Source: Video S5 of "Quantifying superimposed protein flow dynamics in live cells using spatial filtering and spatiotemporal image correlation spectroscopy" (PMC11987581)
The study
The authors use spatiotemporal image correlation spectroscopy (STICS), which turns correlated intensity fluctuations into flow vectors, and test whether filtering images beforehand helps separate flows at different spatial scales.

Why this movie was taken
It shows flow vectors for the myosin data, apparently from the unfiltered images (opening card: "Original Image (OI)"). Immortalised human umbilical vein endothelial cells stably express mRuby3-MYL9 (grey), a myosin light chain reporting active and inactive nonmuscle myosin II. Widefield imaging, one frame per 15 s. Single panel; arrows give local flow direction and speed, with colour probably also coding speed. Each field uses 5 frames (1 min 15 s); K is the field number, F the frames used, T the time. The last field reads 21m00s. Scale bar 5 µm; reference arrow 0.1 µm/min.

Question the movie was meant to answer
What flow directions and speeds does STICS report across this region, and how do they vary over space and time?

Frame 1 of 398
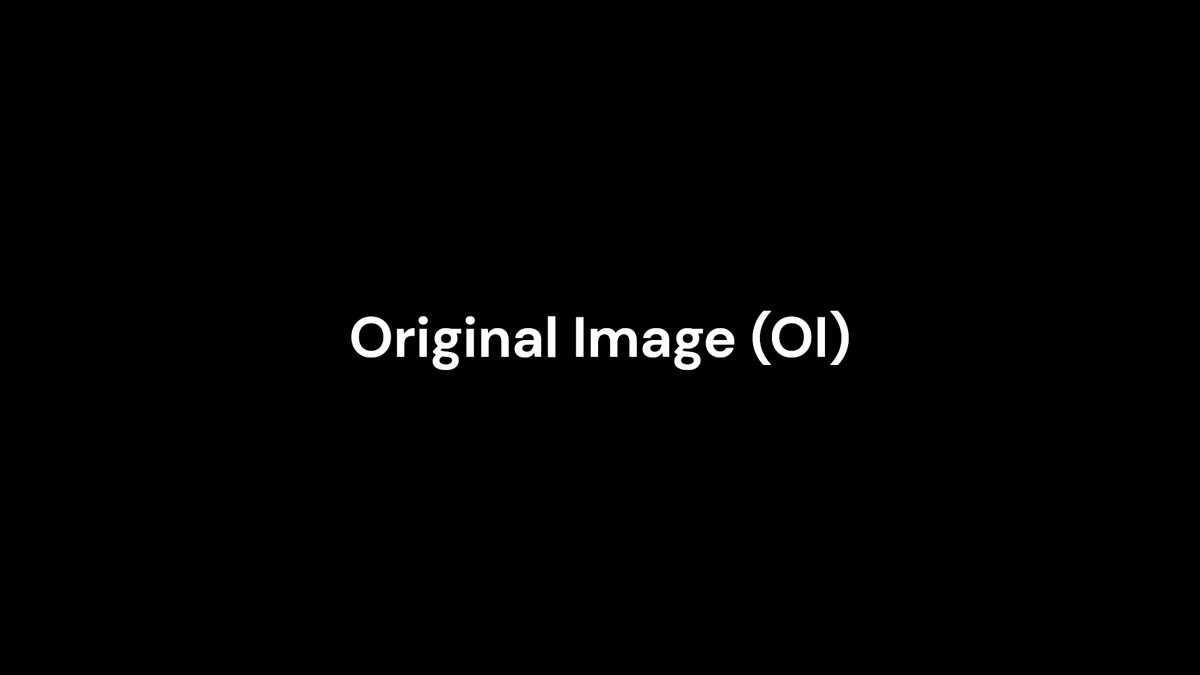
Endothelial cells pull on their surroundings and hold their shape through nonmuscle myosin II, a motor of two heavy chains, each carrying an essential and a regulatory light chain. The tagged protein here, MYL9, is a regulatory light chain. In other work, its phosphorylation by kinases such as MLCK and ROCK unfolds the motor, which assembles into bipolar filaments about 300 nm long. These filaments slide antiparallel actin together, building stress fibres and transverse arcs anchored at focal adhesions. In many spreading cells, myosin assembles near the edge and moves inward with retrograde actin flow.

mRuby3-MYL9 marks folded, inactive myosin as well as filaments, so brightness alone will report where myosin is, not how hard it pulls. STICS follows how intensity patterns shift over 75 s windows. Its arrows will therefore give net pattern movement, which could come from filaments carried by actin, whole bundles contracting or the cell shifting, and blurred out-of-focus myosin may contribute. Assembly and turnover could also mimic movement.

No cell is visible yet: the title card only announces the "Original Image", so probably unfiltered data in which fast and slow flows remain mixed. The myosin's organisation and flow at the start cannot be judged from this frame.

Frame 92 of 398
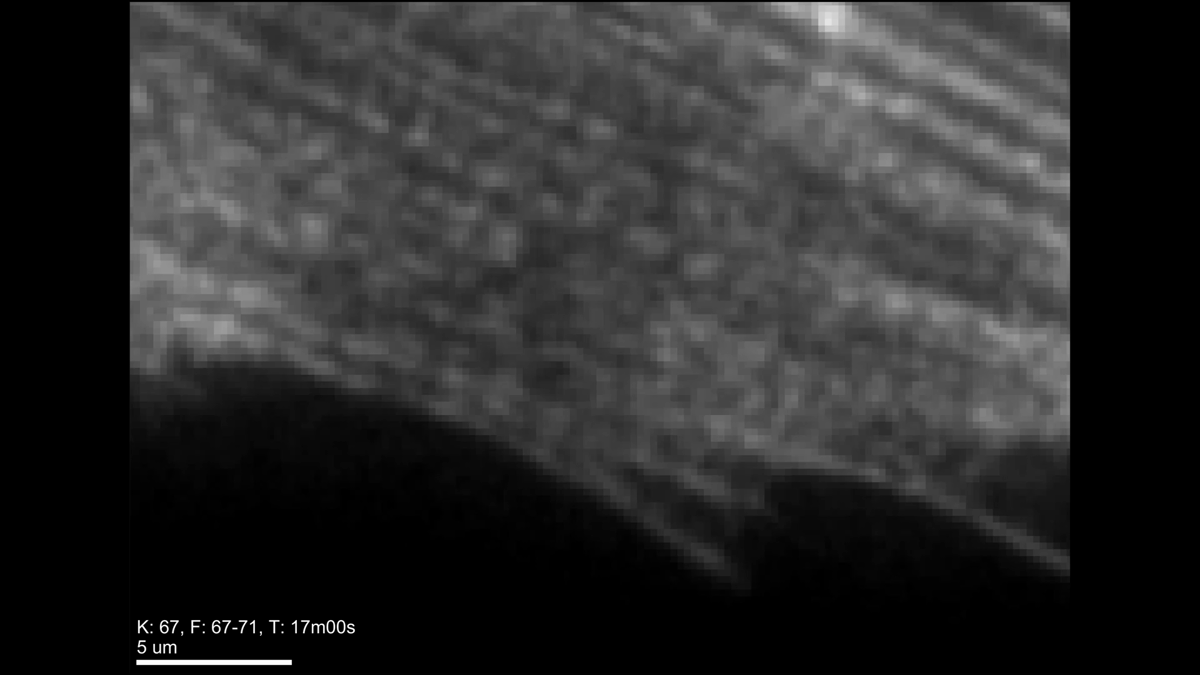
Nonmuscle myosin II is organised here into a contractile array at the edge of a spread endothelial cell. mRuby3-MYL9 marks long, nearly parallel bundles that run roughly along the edge, probably stress fibres. Some look beaded, with spots a micrometre or two apart. In other cells, such beading reflects clusters of bipolar filaments alternating with actin crosslinkers such as α-actinin, so each bundle can shorten like a chain of small contractile units.

Between the bundles, myosin forms a dimmer, speckled meshwork, which may include small filament clusters as well as out-of-focus and unassembled myosin. Thin myosin-lined bundles border the free edge, which bows inward on either side of a pointed corner. That shape fits cortical tension pulling between attached points, probably focal adhesions, though none are labelled.

At 17m00s there are no flow arrows, and no earlier view of the cell to compare, so the array's movement cannot yet be judged.

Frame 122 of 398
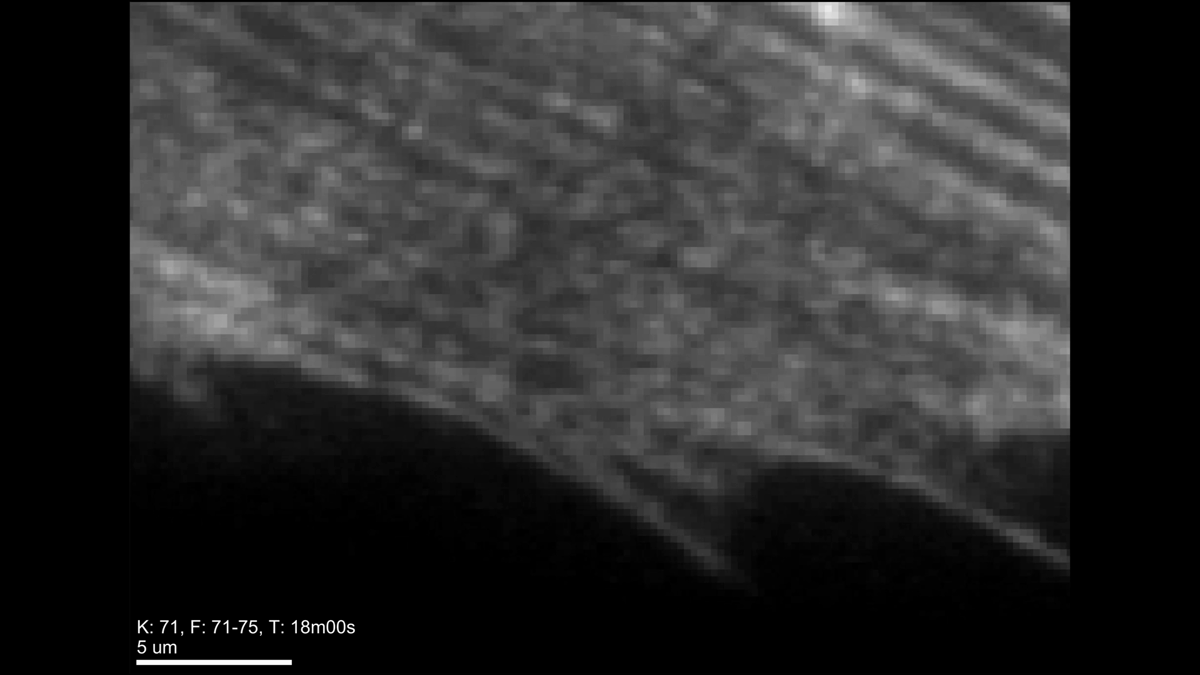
The contractile bundles creep sideways toward the cell interior while the myosin between them reorganises. The thick inner bundles keep their course and most of their beads, but shift inward by about 0.2 µm over this minute, and the speckled meshwork moves about as far. The thin cable along the free edge between the patch and the corner stays within about 0.1 µm, so image drift alone is unlikely. Myosin moving inward from a standing edge fits slow retrograde flow or contraction of the whole network, though actin is unlabelled.

Individual mRuby3-MYL9 spots also dim, brighten or change outline between 15 s steps. Small filament clusters are probably assembling and dissolving, though focus changes and noise could contribute.

Beside the myosin-rich patch, a faint nub about 1 µm long extends outward, clearest from 17m45s, and a still fainter fringe begins to spread along the neighbouring edge. Both are dimmer than the bundles, fitting actin-driven protrusion with little assembled myosin, which is a guess. The thin web behind the pointed corner meanwhile draws back by about 0.5 µm.

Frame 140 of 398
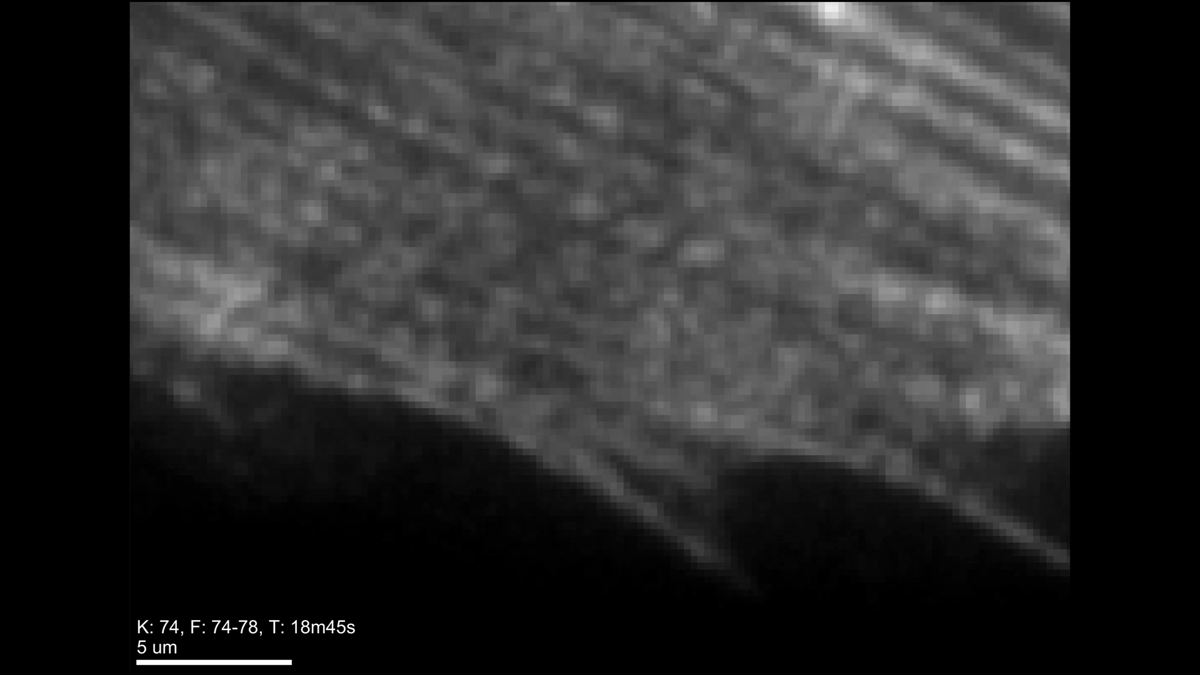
The endothelial cell reshapes its edge while the inward creep of its contractile bundles slows to about 0.1 µm over these 45 s. The thin membrane web behind the pointed corner draws back by roughly another 0.7 µm, fastest by 18m15s, deepening the notch. The tip and its bordering myosin bundle nearly keep their places, so the tip is probably still anchored. Tension along the concave edge, unbalanced by protrusion, could explain this, though a thin membrane leaving focus might look similar.

Beside the edge patch, the low-myosin fringe advances by about 0.6 µm, so one stretch of margin extends while its neighbour retracts. The nub there now contains a distinct mRuby3-MYL9 spot, which softens my earlier reading of little assembled myosin. The spot stays nearly still through 18m45s. It may be a filament cluster forming behind a protruding front, although pooled unassembled myosin would also appear bright.

In the meshwork, a few spots persist for the full 45 s while neighbours flicker. Some clusters therefore outlast the 15 s steps, giving STICS structures to track.

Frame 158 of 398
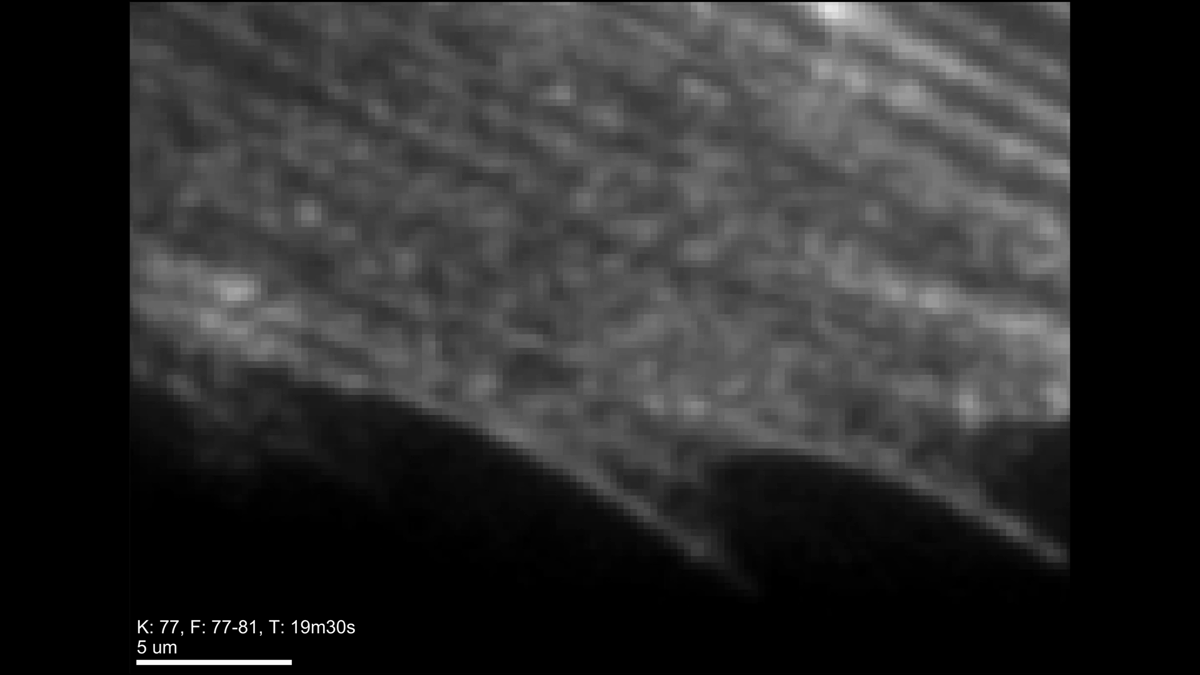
Myosin is thinning around a persistent cluster in the contractile patch at the cell edge. The meshwork behind the patch loses about 15% of its mRuby3-MYL9 signal from 18m45s to 19m30s and the material around the cluster dims similarly, so a spot roughly 1 µm across stands out more with each step. The spot itself gains only about 5% and stays in place, so its contrast comes mostly from neighbours disassembling or dispersing rather than from new myosin arriving. The inner bundles keep their brightness and the meshwork toward the notch gains about 5%, so bleaching is not the cause; a tilt in focus could contribute. Whether the cluster pulls harder is unknown, since MYL9 brightness does not report activation.

Outside the patch, the low-myosin fringe brightens by about 30% and its denser part spreads a little farther, probably as a thickening protrusion, while the spot in the nub becomes less compact.

One isolated meshwork cluster stays put as its neighbours fade. The bundles' inward creep nearly stops by 19m30s and the pointed tip holds, so tension there may be near balance.

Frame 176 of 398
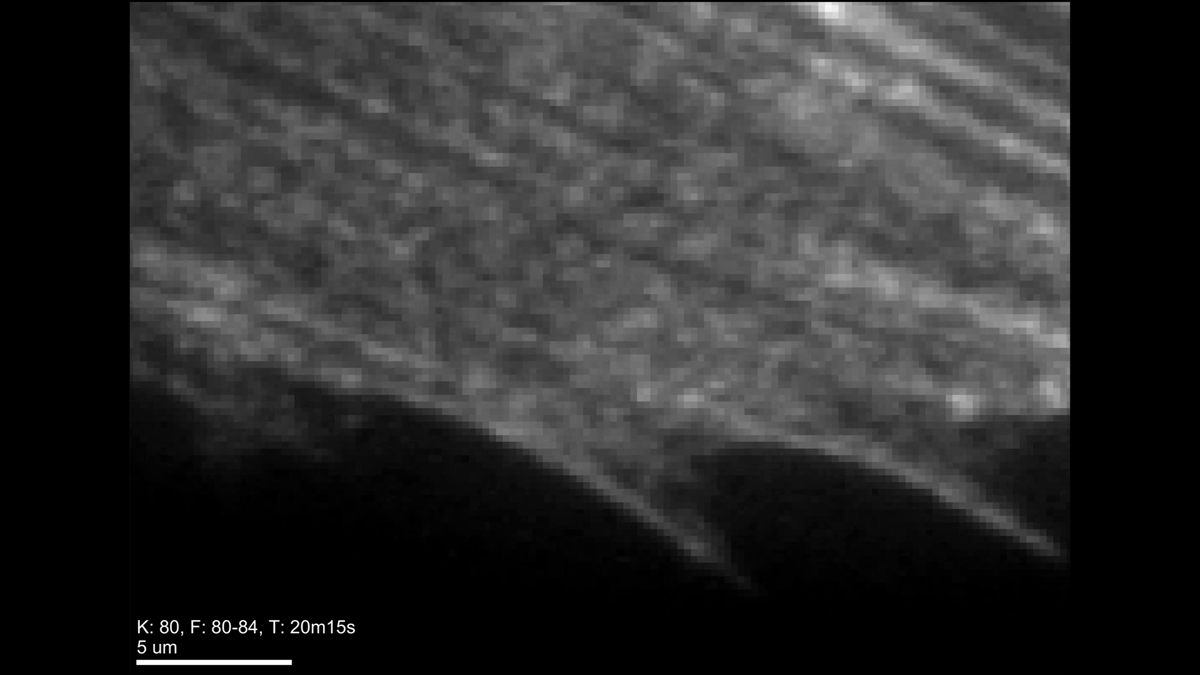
The edge patch keeps losing myosin, and now its long-lasting cluster goes too. The compact mRuby3-MYL9 spot dims stepwise by about a fifth from 19m30s to 20m15s, while a neighbouring spot nearer the free edge fades less and becomes the brighter of the two. The patch as a whole loses about an eighth of its signal, whereas the meshwork inward of the notch gains several percent. No bright material visibly crosses between them, so local filament disassembly in one region and assembly in another is more likely than transport, perhaps by exchange through unassembled myosin. The spot's centre shifts by about 0.2–0.4 µm along the patch, partly with a creep shared by its surroundings.

The fringe beyond the patch begins to withdraw on its side toward the pointed corner, by about 0.6 µm, while its denser core persists.

The isolated meshwork cluster fades in place, becoming hard to distinguish by 20m15s, although the last image differs in sharpness and grain, and loss of focus could contribute.

The long bundles and edge cables keep their courses. Myosin thus turns over in clusters and patches while the larger contractile framework persists, probably because its anchors and crosslinked actin endure.

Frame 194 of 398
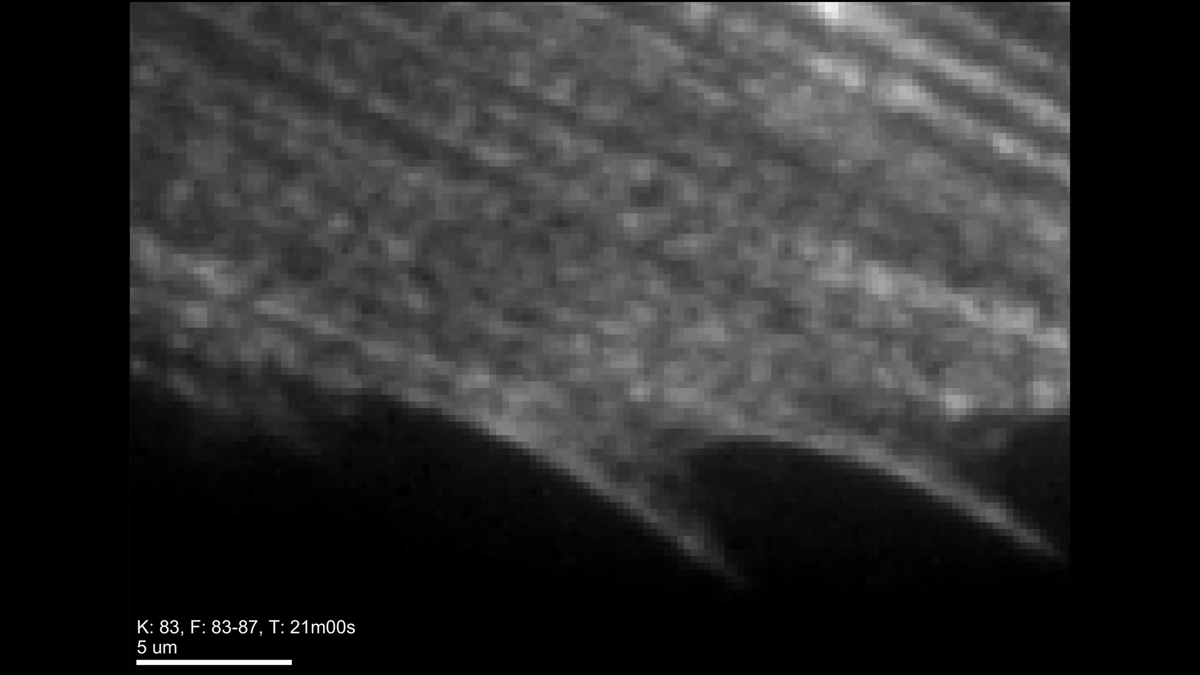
The endothelial cell draws in, or lifts, its thin outer fringe while its contractile framework holds. The low-myosin fringe outside the edge patch becomes fainter and narrower, its denser core mainly after 20m30s, and the change remains when the image sharpens again at 21m00s. Short-lived protrusions often withdraw when they fail to adhere, and that is probably what happens here, though adhesions are unlabelled.

Within the patch, both bright mRuby3-MYL9 spots fade further, and by 21m00s the patch holds about a quarter less signal than it did at 18m00s. The meshwork inward of the notch meanwhile reaches about a quarter more. Opposite changes in one cell argue against bleaching and suggest that filaments disassemble at the patch and accumulate toward the notch, though a slow focus tilt could contribute.

Turnover is uneven. In the meshwork, a streak shortens into a compact spot by 20m30s and stays there, beside another that persists throughout, probably because some filament clusters are better held by the actin network.

The bundles and edge cables keep their courses. Meshwork spots and the concave margins shift slightly inward, by about 0.1–0.2 µm, part of which may be drift.

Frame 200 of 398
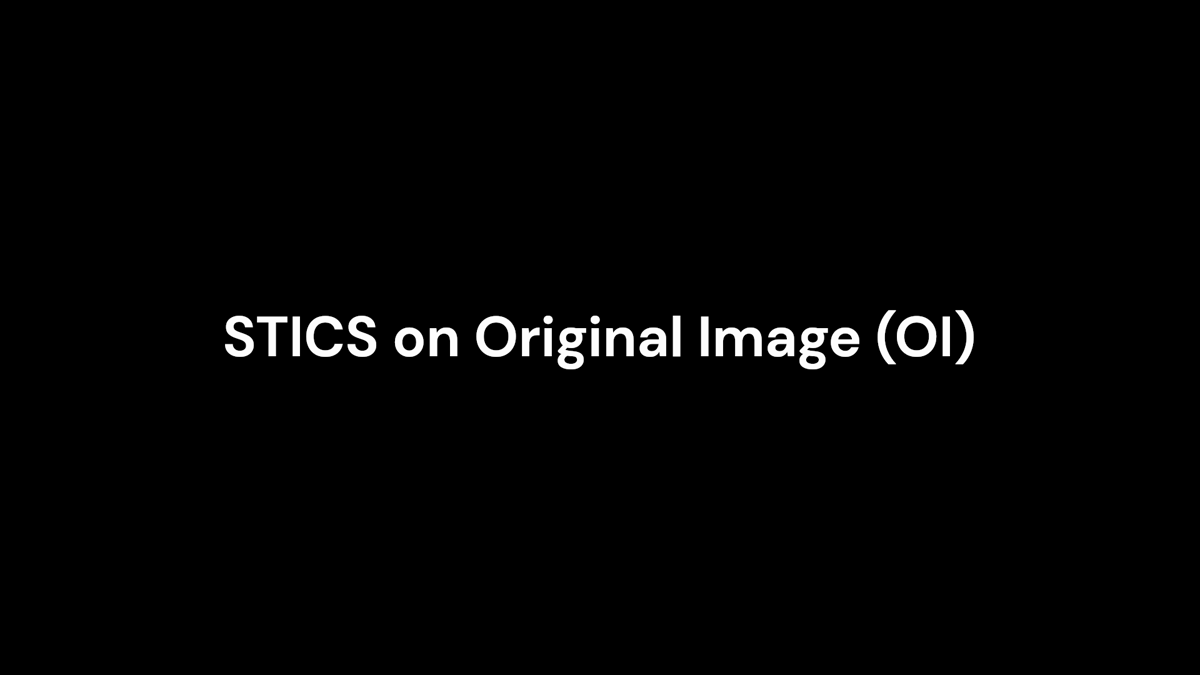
The cell is out of view, so this frame adds nothing on what its myosin did after 21m00s. The card announces STICS on the original image, which explains the missing arrows: the run so far showed the mRuby3-MYL9 images alone, and flow vectors should follow.

The first run sets up what those vectors must be tested against. The inner bundles and meshwork crept inward at about 0.2 µm/min at first and nearly stopped by 19m30s, after which the meshwork moved more than the bundles, while the edge cable hardly moved. Good vectors should therefore point inward over most of the cell early on. Myosin also dimmed by about a quarter over the edge patch and brightened by as much inward of the notch. Such broad brightness changes could bias correlation of unfiltered images, making a fading region appear to shift toward its neighbours without any filament moving.

The last label (field 83, frames 83–87) suggests that fields advance one frame at a time. Successive fields would then share four of five images, so some smoothness over time would come from the analysis, not from steady myosin flow.

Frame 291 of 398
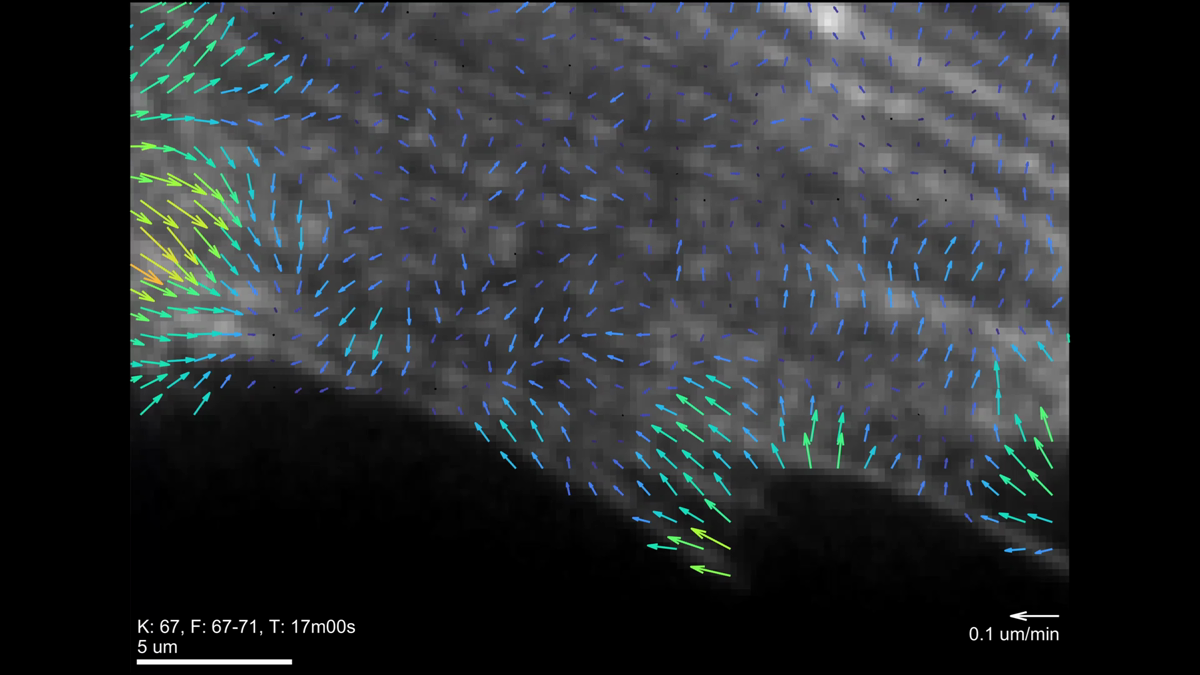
Myosin at the cell margin is reported to move mostly inward or along the edge, while much of the interior appears slower. STICS gives up to about 0.1 µm/min in the edge patch, where the pattern heads along the patch and meets weaker, edge-directed flow from the meshwork, leaving near-zero vectors between. Such convergence fits local contraction gathering filaments, but uneven brightening could mimic it.

The pointed corner's vectors run back along the edge cable, and those at the notch point inward, as expected for retrograde flow or edge retraction. The web is already drawing back in the images, so this agreement is credible.

Over the long bundles, short vectors mostly cross the cables toward the interior. That direction matches the bundles' visible creep, but the creep is nearer 0.2 µm/min, so the arrows understate it several-fold. The meshwork's speckles creep inward about as fast, yet its vectors are near zero and mixed. Small, locally aligned patches there are therefore doubtful, and their slowness does not exclude motion shared by the whole network.

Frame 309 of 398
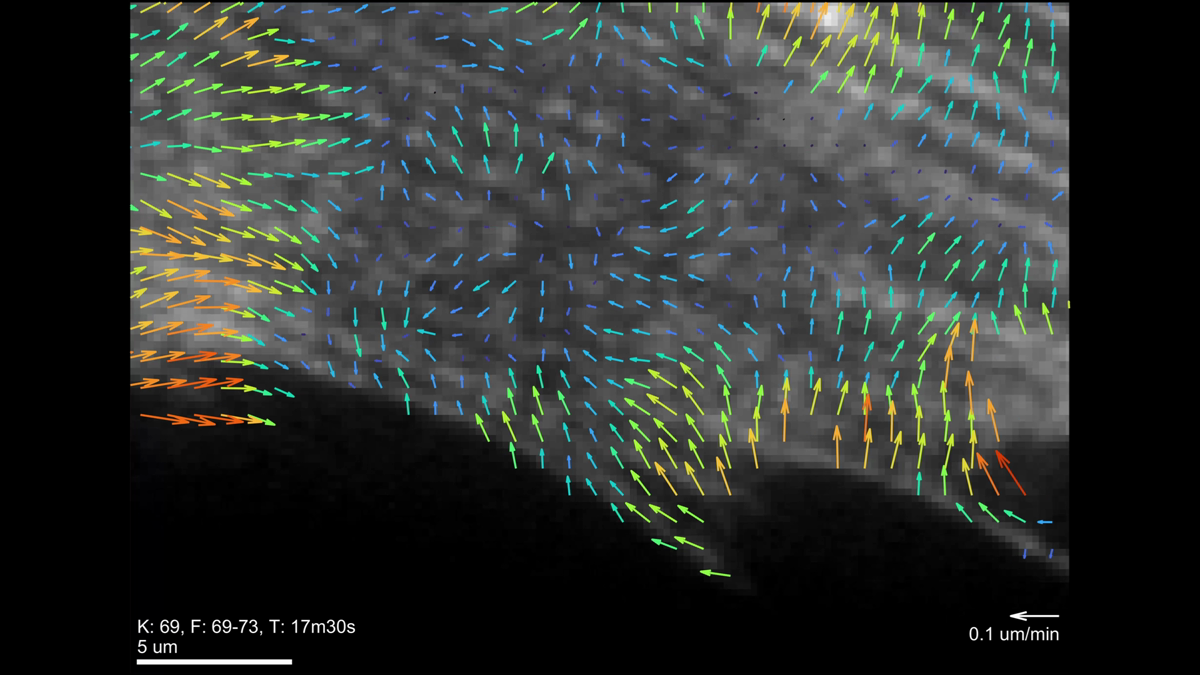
Inward movement of myosin is reported across more of the cell over these 30 s. Behind the pointed corner, STICS now gives a continuous inward band along the concave edge, leading into the web, which is drawing back in the images. This fits tension retracting a weakly adherent edge, and the moving boundary may itself generate many of the vectors.

Across the thick inner bundles, short vectors grow to nearly 0.1 µm/min, mostly perpendicular to the cables. They report bundles creeping sideways toward the cell interior more than sliding lengthwise, and the images support this: the bundles shift inward at about 0.2 µm/min while the edge cable beyond the patch hardly moves. The meshwork creeps inward too, although its vectors remain near zero or opposed.

In the edge patch, flow turns from oblique to nearly parallel with the edge, heading toward the corner, and the convergence zone moves roughly 1–2 µm into the meshwork. The patch's own spots do not travel that way, so changing brightness may steer these arrows. Vectors drop out within the patch at 17m15s, perhaps where changing clusters spoil the correlation. Four of five images are shared between successive fields, so these changes rest on little new data.

